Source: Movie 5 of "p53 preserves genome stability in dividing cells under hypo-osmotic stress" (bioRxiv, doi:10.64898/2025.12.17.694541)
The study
The authors keep RPE-1 cells, an hTERT-immortalized, near-diploid human line, in diluted medium for up to three days and follow growth, the cell cycle and p53 activity.

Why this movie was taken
It follows a single seeded cell, and any progeny, in hypo-osmotic medium ("Hypo": culture medium mixed 1:1 with water, about 136 mmol/kg); a companion movie shows the iso-osmotic control. The cell sits on a circular fibronectin-coated micropattern of about 8000 µm², which keeps it in place for tracking. Top panel: phase contrast in grey with H2B-mScarlet (red), a histone label marking chromatin and used to outline nuclei. Bottom panel: p53RE (green), a p53 activity reporter in which a p53 response element from the p21 promoter drives nuclear-targeted mNeonGreen carrying a degron. One image every 10 min for 72 h, 40× objective; clock printed at top. Scale bar 50 µm.

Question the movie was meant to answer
Over three days in hypo-osmotic medium, how do the nucleus and the p53 reporter signal behave, and is there any relation to the cell cycle?

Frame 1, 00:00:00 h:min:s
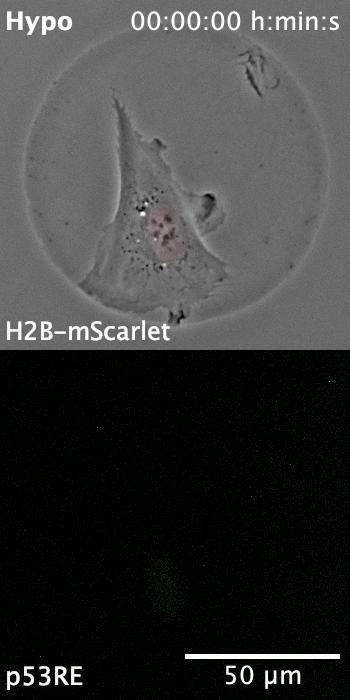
A single RPE-1 cell, an epithelial cell line with functional p53, has attached to a fibronectin disc large enough that it can crawl but not leave. In cycling cells, MDM2 keeps p53 scarce by driving its degradation. When stress stabilizes p53, it induces p21, which inhibits CDKs and can hold the cell in G1 or G2. The reporter borrows p21's p53 response element, and its degron makes the nuclear signal follow recent promoter activity, with some lag, instead of simply accumulating. Diluted medium draws water in. Other cells swell within minutes, then recover much of their volume by releasing ions and organic osmolytes, so three days of filming tests longer-term adaptation: whether the nucleus still grows, the cell still divides, and p53 becomes active.

The cell is now in interphase, with H2B-mScarlet filling one intact oval nucleus that holds several dark nucleoli, a sign of decondensed chromatin; its cycle phase cannot be told. It covers only part of the disc, with a broad margin, ruffle-like protrusions and a long tapered extension, so it is adherent and probably motile. Vesicles cluster around the nucleus. p53RE is barely above background in the nucleus, consistent with low basal p53 activity. One frame cannot show whether the cell has swollen.

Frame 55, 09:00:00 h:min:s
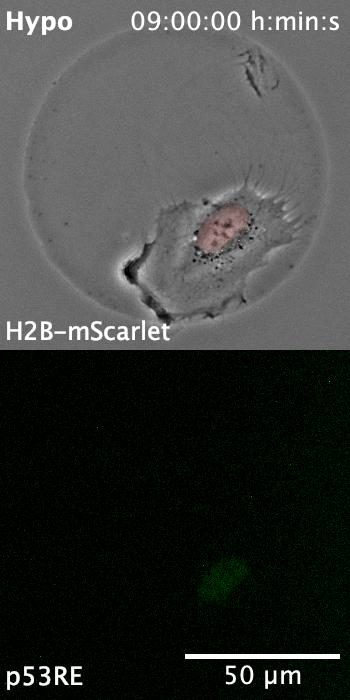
The cell stays in interphase and keeps crawling, so nine hours in diluted medium have not stopped its actin-based motility. It patrols the disc edge, reversing more than once: it climbs one side by 3 to 4.5 h, is back near its starting side at 6 h, then heads out and turns again. Between 7.5 and 9 h, the ruffling front and the trailing retraction fibres swap ends, so its polarity flips within 90 minutes. Rac-driven protrusion probably collapses where the adhesive area ends and re-forms opposite.

The nucleus remains single with nucleoli intact, so no division has occurred, and its projected area stays near 180 µm² throughout. It therefore neither grows nor, at this time scale, shows lasting swelling in area. p53RE roughly doubles, but almost all of the rise comes in a step between about 4:30 and 5 h, when H2B-mScarlet and the empty background also jump. A degron reporter and a stable histone would not leap together within half an hour, so a change in illumination is the likeliest cause, and p53 activation in the mother is not shown.

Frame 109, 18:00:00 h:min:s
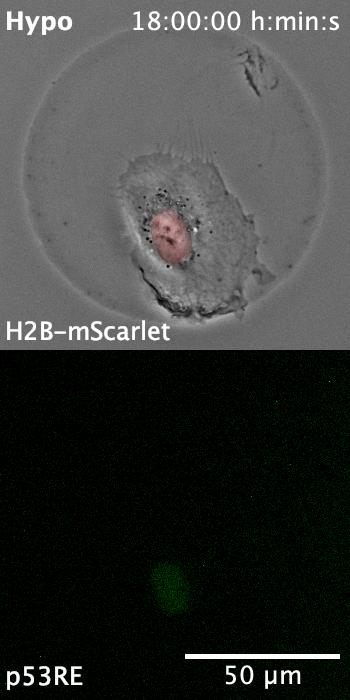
The cell remains in interphase 18 hours into dilution, and p53RE has not escalated. In the companion iso-osmotic movie successive divisions come about 15 to 16 h apart, so this cell has already spent longer in interphase than a whole cycle takes there. One cell of unknown starting phase cannot distinguish a slow cycle from a pause. The single nucleus changes orientation as the cell turns but keeps a projected area near 180 µm², narrowing briefly around 18 h. p53RE dips at about 10 to 14 h and recovers by 18 h, but the background dips and recovers with it, so this is not a p53 pulse. H2B-mScarlet also steps up with the background near 14.5 to 15 h, although it gains more than p53RE, so some histone accumulation is possible.

The cell keeps repolarizing: its broad ruffling front faces the disc interior at 10.5 h, then the nearby edge at 12 h, with further turns later. Fluid-filled, phase-bright vesicles appear behind the ruffles at 12 and 14 h, and another moves from the cell margin toward the nucleus near 16.5 h. They shrink within tens of minutes, which favours macropinosomes closing from ruffles over osmotic vacuolation.

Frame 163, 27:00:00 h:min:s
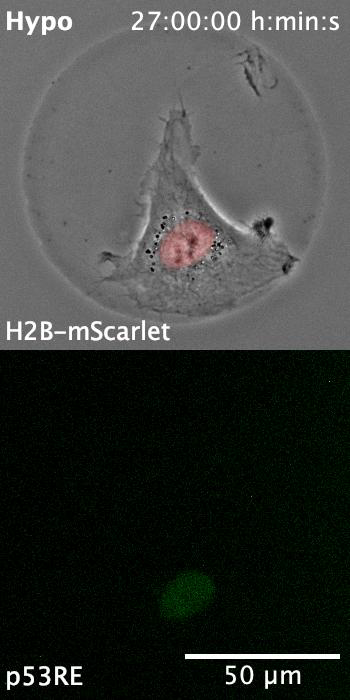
The nucleus now grows, modestly and gradually. Its projected area is near 177 µm² at 18 to 20 h, about 190 µm² by 22 to 24 h and close to 196 µm² from 26 h, a gain of roughly a tenth. Biosynthetic growth and nuclear import through S/G2 could explain this, but the cell also spreads into wide, stretched shapes, and tension from the actin cytoskeleton flattens nuclei, so area need not mean volume. Nucleoli and chromatin stay interphase-like, so 27 hours have passed without mitosis, much longer than the 15 to 16 h between divisions in the companion iso-osmotic movie. The cycle is therefore probably slowed, though not shown to be arrested. p53RE stays low: most of its small rise comes with a background step near 19 h, and it then holds level while the nucleus enlarges, so reporter synthesis probably keeps pace.

Motility remains vigorous: the cell sweeps around the disc until 24 h, then stalls, with protrusions at opposite ends by 25.5 h and three arms by 27 h. Concave edges between arms suggest actomyosin tension between competing adhesion sites. Dark perinuclear granules become more prominent, perhaps lysosomes or lipid droplets.

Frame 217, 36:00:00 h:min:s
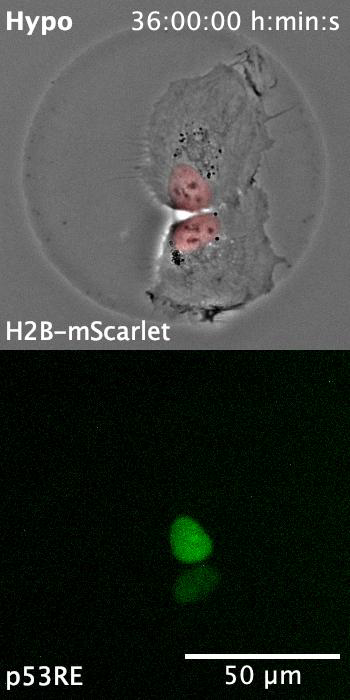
The cell divides, but slowly. Nucleoli fade and chromatin coarsens in prophase by about 28:30; the cell is fully rounded with condensed chromatin by 28:50, and the chromosomes do not separate until 30:20. That is about 90 minutes, against 20 to 30 minutes in the companion iso-osmotic movie. The spindle checkpoint probably waited for attachments to be completed. The cells cleave by 30:30 and have flattened by 30:50. A faint H2B strand between the masses at 30:30 could be lagging chromatin or an effect of the bright halo; both daughters then form single nuclei without a visible micronucleus.

Each nucleus starts near 115 µm² and expands to about 150 µm² by 35 to 36 h as nucleoli reappear, much as iso-osmotic daughters do at this age. p53RE is first equal in both. The upper daughter brightens from about 32:20 and rises steeply after 34 h, reaching about three times her sister's level by 36 h, while H2B-mScarlet is similar in both. p53 is therefore probably driving the promoter. In RPE-1 cells mitosis lasting about 100 minutes can raise p53 and p21 in daughters through 53BP1 and USP28 (PMC4946878). Such a signal could act here, but it should reach both sisters, so unequal inheritance, damage or chance may set the difference.

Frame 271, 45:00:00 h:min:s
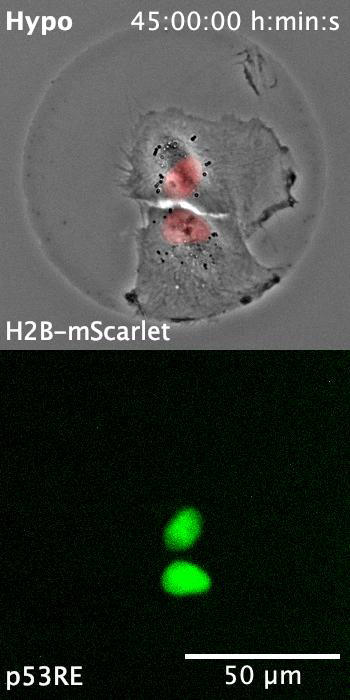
Both sisters now activate p53 and their nuclei stop growing. The later sister begins to climb at about 35 to 36.5 h, three to four hours after the first, and by 45 h reaches what the first showed near 37.5 h. The first responder rises steeply to about 39 h and is high by 42 h, near the top of the display range, where further increases would be hidden. Her whole-nucleus signal, not only its concentration, rises several-fold, and H2B-mScarlet gains far less, so promoter activation is more likely than thickening or focus. The divergence at 36 h therefore looks like a delay plus a difference in level, with a shared cause such as continuing osmotic stress or the long mitosis.

Both nuclei shrink back from about 150 to 130 µm² by 38 to 39 h and stay there. In the companion iso-osmotic movie daughters pass 180 µm² and approach 200 µm² within about 10 to 12 h of division. Poor nuclear growth and p53 activation thus coincide, though which drives which is open. Neither daughter divides in the 14.5 hours since mitosis, too soon to call arrest.

The attached pair circles one way until about 40 h, then reverses, so p53 activation spares adhesion and motility.

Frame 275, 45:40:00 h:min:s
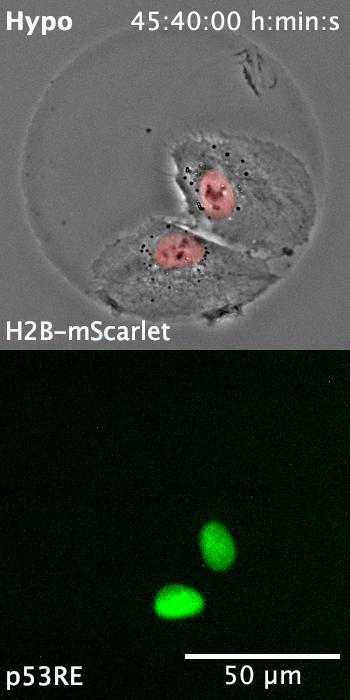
The sisters partly let go of each other and then re-form contact, so the junction between them is labile. Their shared, steep border peels back by 45:20, a gap opens along much of it by 45:30, and their edges meet again by 45:40. Actomyosin pulling in each cell probably exceeds adhesion at the young contact, and new lamellipodia then restore it. This resembles contact-inhibition behaviour in other cells, but one cycle cannot establish that.

The later-responding sister drops its rear extensions and spreads into a fan against the disc edge, while the brighter one broadens along its own stretch of edge, so high p53 activity still spares rapid remodelling.

p53RE stays near the display maximum in the first responder and looks slightly dimmer in its sister by 45:40. That sister's nucleus also looks broader with sharper nucleoli, so flattening as the cell spreads, or a focus change, is likelier than p53 shutting off within minutes. Neither cell enters mitosis.

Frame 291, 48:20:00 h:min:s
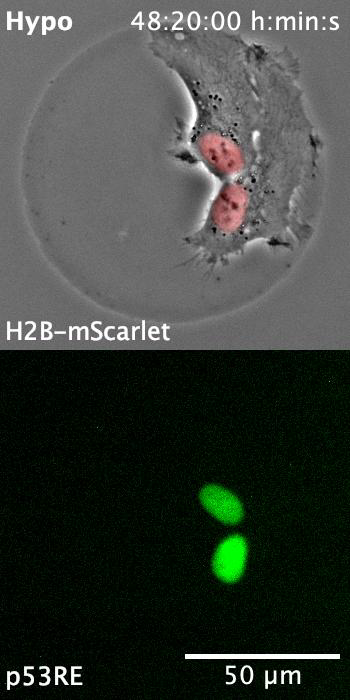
The sisters polarize together: by 47:50 they share a crescent along one side of the disc, with broad lamellae at the rim and nuclei drawn close together behind a taut, concave rear edge. First each tests another direction. The brighter sister stretches a long arm by 46:10 and withdraws it by 47:00, when the other extends one into the open disc that also shortens by 47:30. The later responder then advances along the rim, and by 48:20 its sister's lamella probably lies alongside it across their lengthened border. Rac-driven protrusion at the rim and actomyosin contraction behind would explain this.

The brighter nucleus bends into a bean shape at 47:50 and is oval again by 48:20, so contraction or crowding probably deforms it elastically. Its p53RE looks fuller as it narrows, which thickening could explain, though it remains bright afterwards. The later responder's p53RE stops climbing and sags slightly, staying clearly lower. Neither cell divides, about 18 hours after mitosis.

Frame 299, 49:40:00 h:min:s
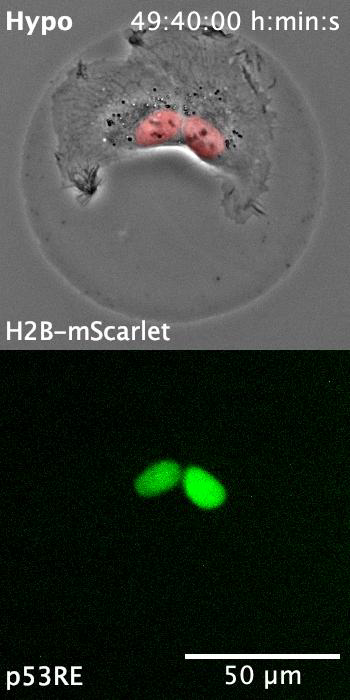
The sisters now migrate as one unit, carrying their nuclei about a quarter turn around the disc in 80 minutes with the later responder leading. That cell pushes a ruffling arm along the rim by 48:50. The brighter sister follows, its stretched tail drawn in between 48:50 and 49:00, as its rear adhesions probably release under actomyosin tension. It then protrudes again on its trailing side by 49:40, so the pair spreads into a nearly symmetrical crescent. Opposing protrusions could slow or reverse the rotation, but that remains to be seen.

The nuclei draw together behind the lamellae, against a taut, concave edge that appears continuous across both cells. This could be a shared contractile actin arc, although two separately tensed edges meeting at the contact would look similar.

p53RE remains near the display maximum in the trailing cell, where a change would be hidden. In the leader it is about 15% below its peak near 45 h, while the background is steady and H2B-mScarlet rises, so its p53 activity may be easing. High reporter activity still coexists with rapid migration, and neither cell divides.

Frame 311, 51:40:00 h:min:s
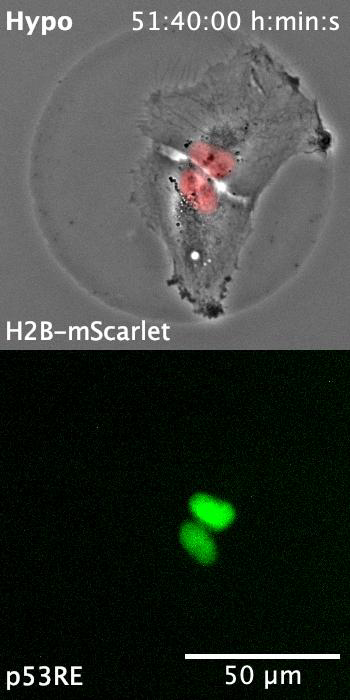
The sisters abandon their joint crescent and reorganize into two opposed cells, nuclei pressed against the border between them. A notch opens in the outer rim at their contact by 50:00 as the rear edge sharpens into a peak. By 50:20 ruffles push into that concavity, and by 50:40 a lamella fills it. The former rear has become a front, probably as Rac-driven protrusion overcame local actomyosin tension. This favours two tensed edges meeting at the contact over one stable shared arc.

The pair keeps turning the same way rather than reversing, fastest from 50:40 to 51:20, then the sisters extend arms toward different parts of the rim. The nuclei collide at 51:00, squeezing the brighter one into a wedge that becomes oval again by 51:20. A round, phase-bright vesicle, perhaps a macropinosome or vacuole, appears in the later responder by 51:40.

p53RE remains near the display maximum in one sister. In the other it brightens briefly while the nuclei overlap, then ends lower, continuing a slow decline of a few per cent per hour since 45 h that H2B-mScarlet does not share. Its p53 activity is probably easing rather than switching off. Neither divides, about 21 hours after mitosis.

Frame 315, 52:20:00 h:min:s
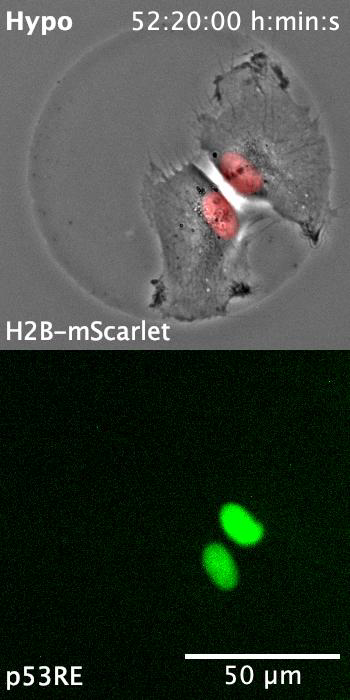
The sisters now pull away from one another while each tests new directions along the rim. The later responder withdraws its narrow arm by 52:00 as its opposite flank ruffles, then reaches the rim again by 52:10 and broadens into a fan, leaving retraction fibres behind at 52:20. Its sister swings a ruffling lamella down the rim at 52:10, then draws that side into a point as ruffles return at its far end. Their border straightens and widens into a bright band, and the nuclei part, so actomyosin tension is probably separating the cell bodies, although full detachment is not clear.

The vesicle in the later responder shrinks by 51:50 and is hard to find by 52:00, which favours a short-lived macropinosome over a persistent osmotic vacuole.

p53RE dims in both nuclei until 52:10 and jumps at 52:20. Because the background and H2B-mScarlet shift with it, this is probably unsteady illumination rather than a p53 pulse. The difference between sisters persists, and neither divides about 22 hours after mitosis.

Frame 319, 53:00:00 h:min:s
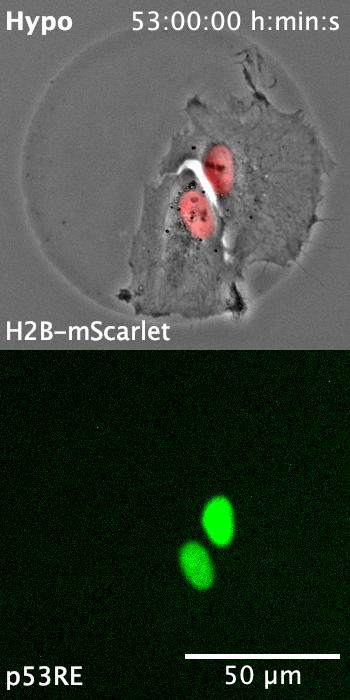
The sisters stop pulling apart and press together again, so the separation suspected at 52:20 has not led to detachment. The brighter sister does most of the work by repolarizing: its ruffling front withdraws by 52:30, leaving retraction fibres, while its opposite side spreads along the rim. By 52:50 that lamella has filled much of the gap beside its sister and become a broad fan. The tall, phase-bright border narrows over the same period and is hooked and uneven by 53:00, probably as actomyosin tension eases and the cells flatten against each other. The later responder extends a ruffling arm into the open disc at 52:30 but retracts it by 52:40, keeping its hold on the rim.

The brighter nucleus turns and loses its indentation as its cell reshapes, again suggesting elastic deformation. p53RE flickers without a trend, most visibly in the later responder, and the sisters' difference persists. Neither divides, about 22 hours after mitosis; that is consistent with delay but does not prove arrest.

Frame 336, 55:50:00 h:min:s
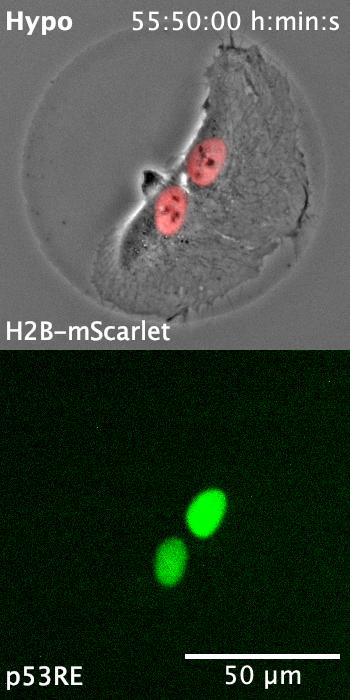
The sisters rebuild the shared crescent they gave up after 49:40, so their collective polarity breaks down and re-forms over several hours. The brighter sister first ruffles toward the open disc at 53:30 but withdraws that front by 54:00, keeping a lasting hold farther along the rim. The notch between their outer lamellae closes by 54:50, partly reopens by 55:20, then largely closes again. Long phase-bright ridges run through both cells at 55:20. By 55:50 the rear is a taut, concave edge close behind both nuclei, probably drawn in by actomyosin tension, although a small ruffle projects there at the contact.

p53RE now jumps up and down between successive images in both sisters, with especially dim ones at 54:50 and 55:20. Background and H2B-mScarlet jump with it, so the illumination is unsteady and these are not synchronized p53 pulses. In dim images, where the first responder is below the display ceiling, it exceeds its sister about 1.7-fold, so their difference is real. Between images with similar background, the later responder is dimmer than near 45 h. Neither divides about 25 hours after mitosis, and both nuclei stay near 130 µm².

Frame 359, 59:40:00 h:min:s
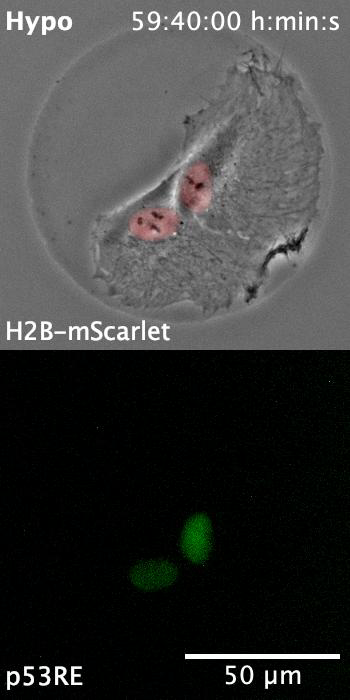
The sisters hold their shared crescent for nearly four hours, so this collective polarity is more durable than their earlier arrangements, although its edges keep changing. Thin protrusions widen the rear by 57:10 to 57:40, then draw back, and by 59:40 a taut phase-bright ridge again runs behind both nuclei, probably under actomyosin tension. The brighter sister pulls away from the rim by 59:00, leaving a thin strand, and has respread there by 59:40. Ruffles push into the notch between the outer lamellae. The later responder's nucleus swings from roughly parallel to its sister's to nearly crosswise, probably turned by contractile forces or crowding.

p53RE shows no sustained fall at the end: the nuclei are bright at 59:30 and very dim ten minutes later, one of many image-to-image swings that the background and the long-lived H2B-mScarlet share. Illumination explains these. With the background taken into account, p53RE in both sisters sinks slowly, by about 3% per hour, while H2B-mScarlet does not, so p53 activity is probably past its peak in both. The difference between sisters persists. Neither nucleus clearly grows, and neither cell divides, about 29 hours after mitosis.

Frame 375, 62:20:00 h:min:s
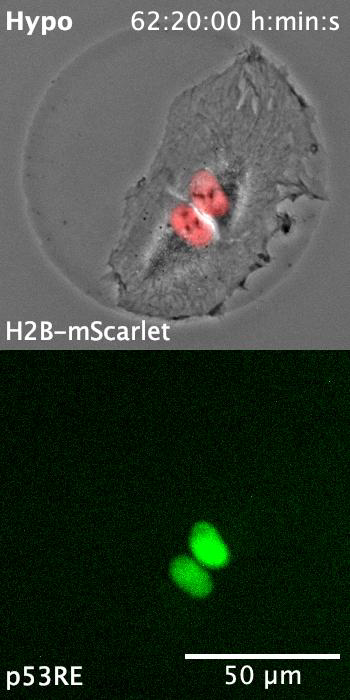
The sisters give up their crescent by turning its rear into protruding fronts. The brighter sister still holds a taut rear edge at 60:30, while the later responder's side is already ruffling. By 61:30 the concavity is filling, and by 61:50 lamellae bulge into the open disc as the rim side turns ragged, with retraction fibres by 62:20. Rac-driven protrusion probably spread where actomyosin tension relaxed. The nuclei end up near the pair's centre, side by side across a bright border; the later responder's has swung round, and the brighter one is briefly indented at 61:50, again suggesting elastic deformation.

p53RE keeps flickering from one image to the next, dim at 60:40, 61:00 and 61:30 and bright at 60:00, 61:40 and 62:20, in step with background and H2B-mScarlet. This supports unsteady illumination over p53 pulsing; the sisters' difference survives it. About 32 hours after mitosis, twice the interval between divisions in the companion iso-osmotic movie, neither has divided and their nuclei stay near 130 to 140 µm². That strengthens the case for a p53-associated arrest without proving it.

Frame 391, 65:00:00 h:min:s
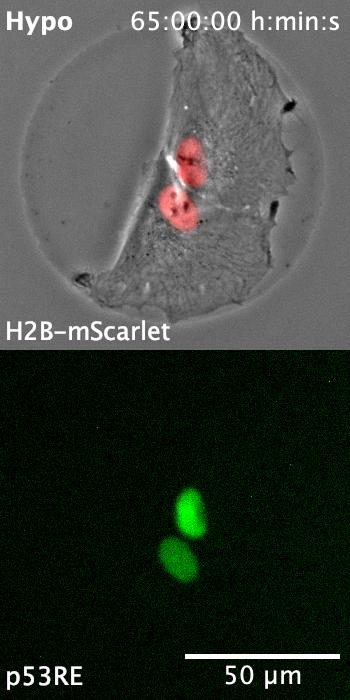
The sisters abandon their push into the open disc and turn that side back into a rear. Lamellae and tension compete there for about two hours: a taut ridge appears beside the later responder at 63:10, protrusion resumes by 63:40, and the brighter sister's edge caves in by 64:30. By 65:00 a nearly straight, phase-bright edge runs close behind both nuclei, probably pulled tight as actomyosin contraction prevails over Rac-driven protrusion. The opposite side stays ragged and short of the rim, so the crescent has not fully re-formed.

The brighter nucleus bends by 64:10 and is still narrow at 65:00, when its projected area is about a tenth smaller. Its uneven p53RE, and the slightly wider gap to its sister, may reflect that thickening. At similar background both sisters are dimmer than some ten hours earlier, while H2B-mScarlet is not, so p53 activity has probably fallen gradually in both; it remains well above the mother's.

Nearly 35 hours after mitosis, neither cell has divided or shows clear nuclear growth. This is more than twice the interval between divisions in the companion iso-osmotic movie, so prolonged, perhaps p53-dependent, arrest becomes more plausible.

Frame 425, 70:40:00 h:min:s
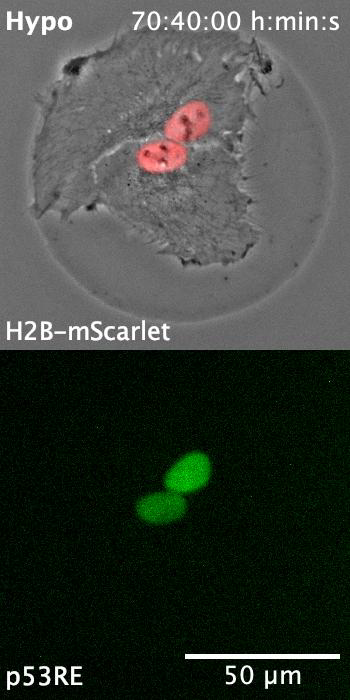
The first responder takes over leadership of the pair, while its sister gives up ground. The taut rear edge slackens by 66:50, and the first responder pushes a broad, fan-like lamella along the rim, reaching a new stretch of it by 69:40. The later responder shrinks away from its side of the rim, its trailing tip folding by 68:50 and drawing in afterwards, probably by actomyosin contraction. The most p53-active cell can therefore still lead migration. The nuclei crowd together and overlap at 68:50, so one cell body probably rides partly over the other, then slide apart to either side of a winding, phase-bright border by 70:40.

The first responder's nucleus regains its oval shape by 66:00 and its p53RE evens out and dims, which supports thickness as a cause of the wider gap at 65:00. With illumination now steady, both signals drift down by about 2% per hour, apart from a brief rise during the nuclear overlap, and do not converge. Just over 40 hours after mitosis, neither cell has divided or shows clear nuclear growth; p53RE still several times the mother's level fits prolonged arrest, although causality remains untested here.

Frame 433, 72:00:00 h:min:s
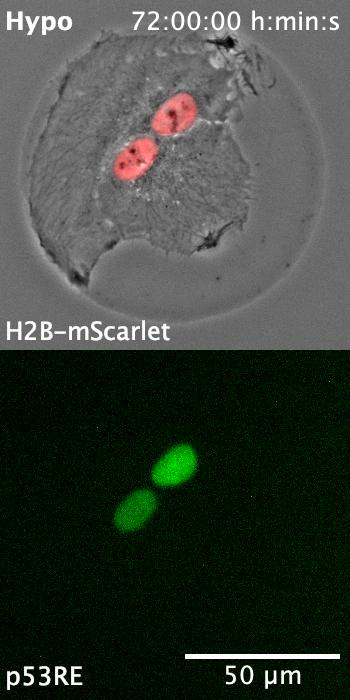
The first responder continues to lead: its lamella spreads along the rim past its sister's flank, with a ruffling tip there by 71:50, while a crumpled tail stays anchored behind it. The later responder ruffles toward the open disc at 70:50, but that side draws in by 71:50 and its ruffles shift to the neighbouring edge. The tall, phase-bright border has mostly flattened by 71:10, probably as tension at the contact eases. The nuclei part, and the later responder's turns into line with its sister's, perhaps dragged by the same flow of cytoskeleton.

p53RE stays higher in one sister, about 1.7 times the other, with only small fluctuations; both remain well above the mother's level though past their peaks. Both nuclei are oval, nucleolated and near 140 µm², still well short of the mother's 196 µm², nearly 42 hours after mitosis. Over three days, this lineage divided once, after a slow mitosis and with p53 activity low, then activated p53 in both daughters, whose nuclei stayed small and did not divide again. In the companion iso-osmotic movie daughters regrow their nuclei and divide repeatedly. That fits a p53-dependent G1 arrest compatible with motility, but one lineage shows correlation only; loss of p53 would test cause.

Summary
RPE-1 cells normally keep p53 scarce; stabilized p53 induces p21, which can block CDK activity. Here a single adherent cell stays motile in interphase for over 28 h in diluted medium, with p53RE dim; its small early changes follow the illumination. Its nucleus gains about a tenth in projected area, from about 177 µm² at 18 to 20 h to 196 µm² after 26 h. Mitosis is slow: the cell is round by 28:50 but separates its chromosomes only at 30:20, about 90 minutes against 20 to 30 in the companion iso-osmotic movie.

Daughter nuclei expand from about 115 to 150 µm² by 36 h, then fall back and stay near 130 to 140 µm². p53RE rises in sequence: one daughter from about 32:20, high by 39 h; her sister from about 35 to 36.5 h, peaking lower near 45 h. After 51 h the images flicker from frame to frame with the illumination. Beneath that, p53RE declines by about 2 to 3% per hour in both, but stays well above the mother's level, and the sisters' difference persists to 72 h. Neither daughter divides in nearly 42 h. Both stay attached and motile, so p53 activity does not shut down actin dynamics.

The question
Largely answered for one lineage. The mother's nucleus enlarges slightly while p53RE stays low and the cell divides; the daughters' nuclei fail to regrow, p53RE rises several-fold, and neither divides again. Iso-osmotic daughters grow from about 110 to nearly 200 µm² in some 12 h and divide every 15 to 16 h; their p53RE stays low until the disc fills with cells late in the movie. The frames at 0, 36, 51:40 and 72 h show the sequence, with 28:40 to 30:50 showing division. Companion FUCCI cells in hypo-osmotic medium mostly end in G1, which supports a G1 arrest here.

The movie cannot show cause. Small nuclei might promote p53 activation: in the companion movie with a nuclear-import inhibitor, iso-osmotic daughters also switch p53RE on strongly. The long mitosis could also contribute, since in RPE-1 cells mitosis of about 100 minutes leads to p53-dependent G1 arrest through 53BP1 and USP28 (PMC4946878). A hypo-osmotic cell that did not divide shows a much weaker p53RE rise, consistent with a role for passage through mitosis. Projected area is not volume, the brightest signal is clipped, and loss of p53 is still needed.

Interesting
1. Sisters start activating p53 three to four hours apart, a lag that widens to about six hours at high levels, and keep different levels (36, 51:40 and 72 h). They share the same long mitosis, so that alone cannot explain the gap; they may inherit unequal damage, p53 or p21, or differ by chance. The difference is very likely real; its cause is unknown. Many sister pairs could be tracked with endogenously tagged p53 and p21 and a 53BP1 damage marker, with and without USP28.

2. The sisters repeatedly form and dissolve a shared crescent with a taut rear (for example 59:40), despite high p53RE. Contact may coordinate Rac and actomyosin across both cells, but disc confinement could suffice. The behaviour is clear, the mechanism speculative. E- or N-cadherin depletion, Rac and myosin reporters, and larger discs would help separate these.

3. Dark perinuclear granules, conspicuous at 36 h, are sparse at 59:40 and 72 h, whereas they persist as cells multiply in the iso-osmotic movie. The cells may consume lipid droplets or remodel lysosomes during adaptation or arrest. Confidence is low to moderate because focus and cell thickness alter phase contrast. Lipid and lysosome dyes, compared with iso-osmotic and p53-null cells, would test this.

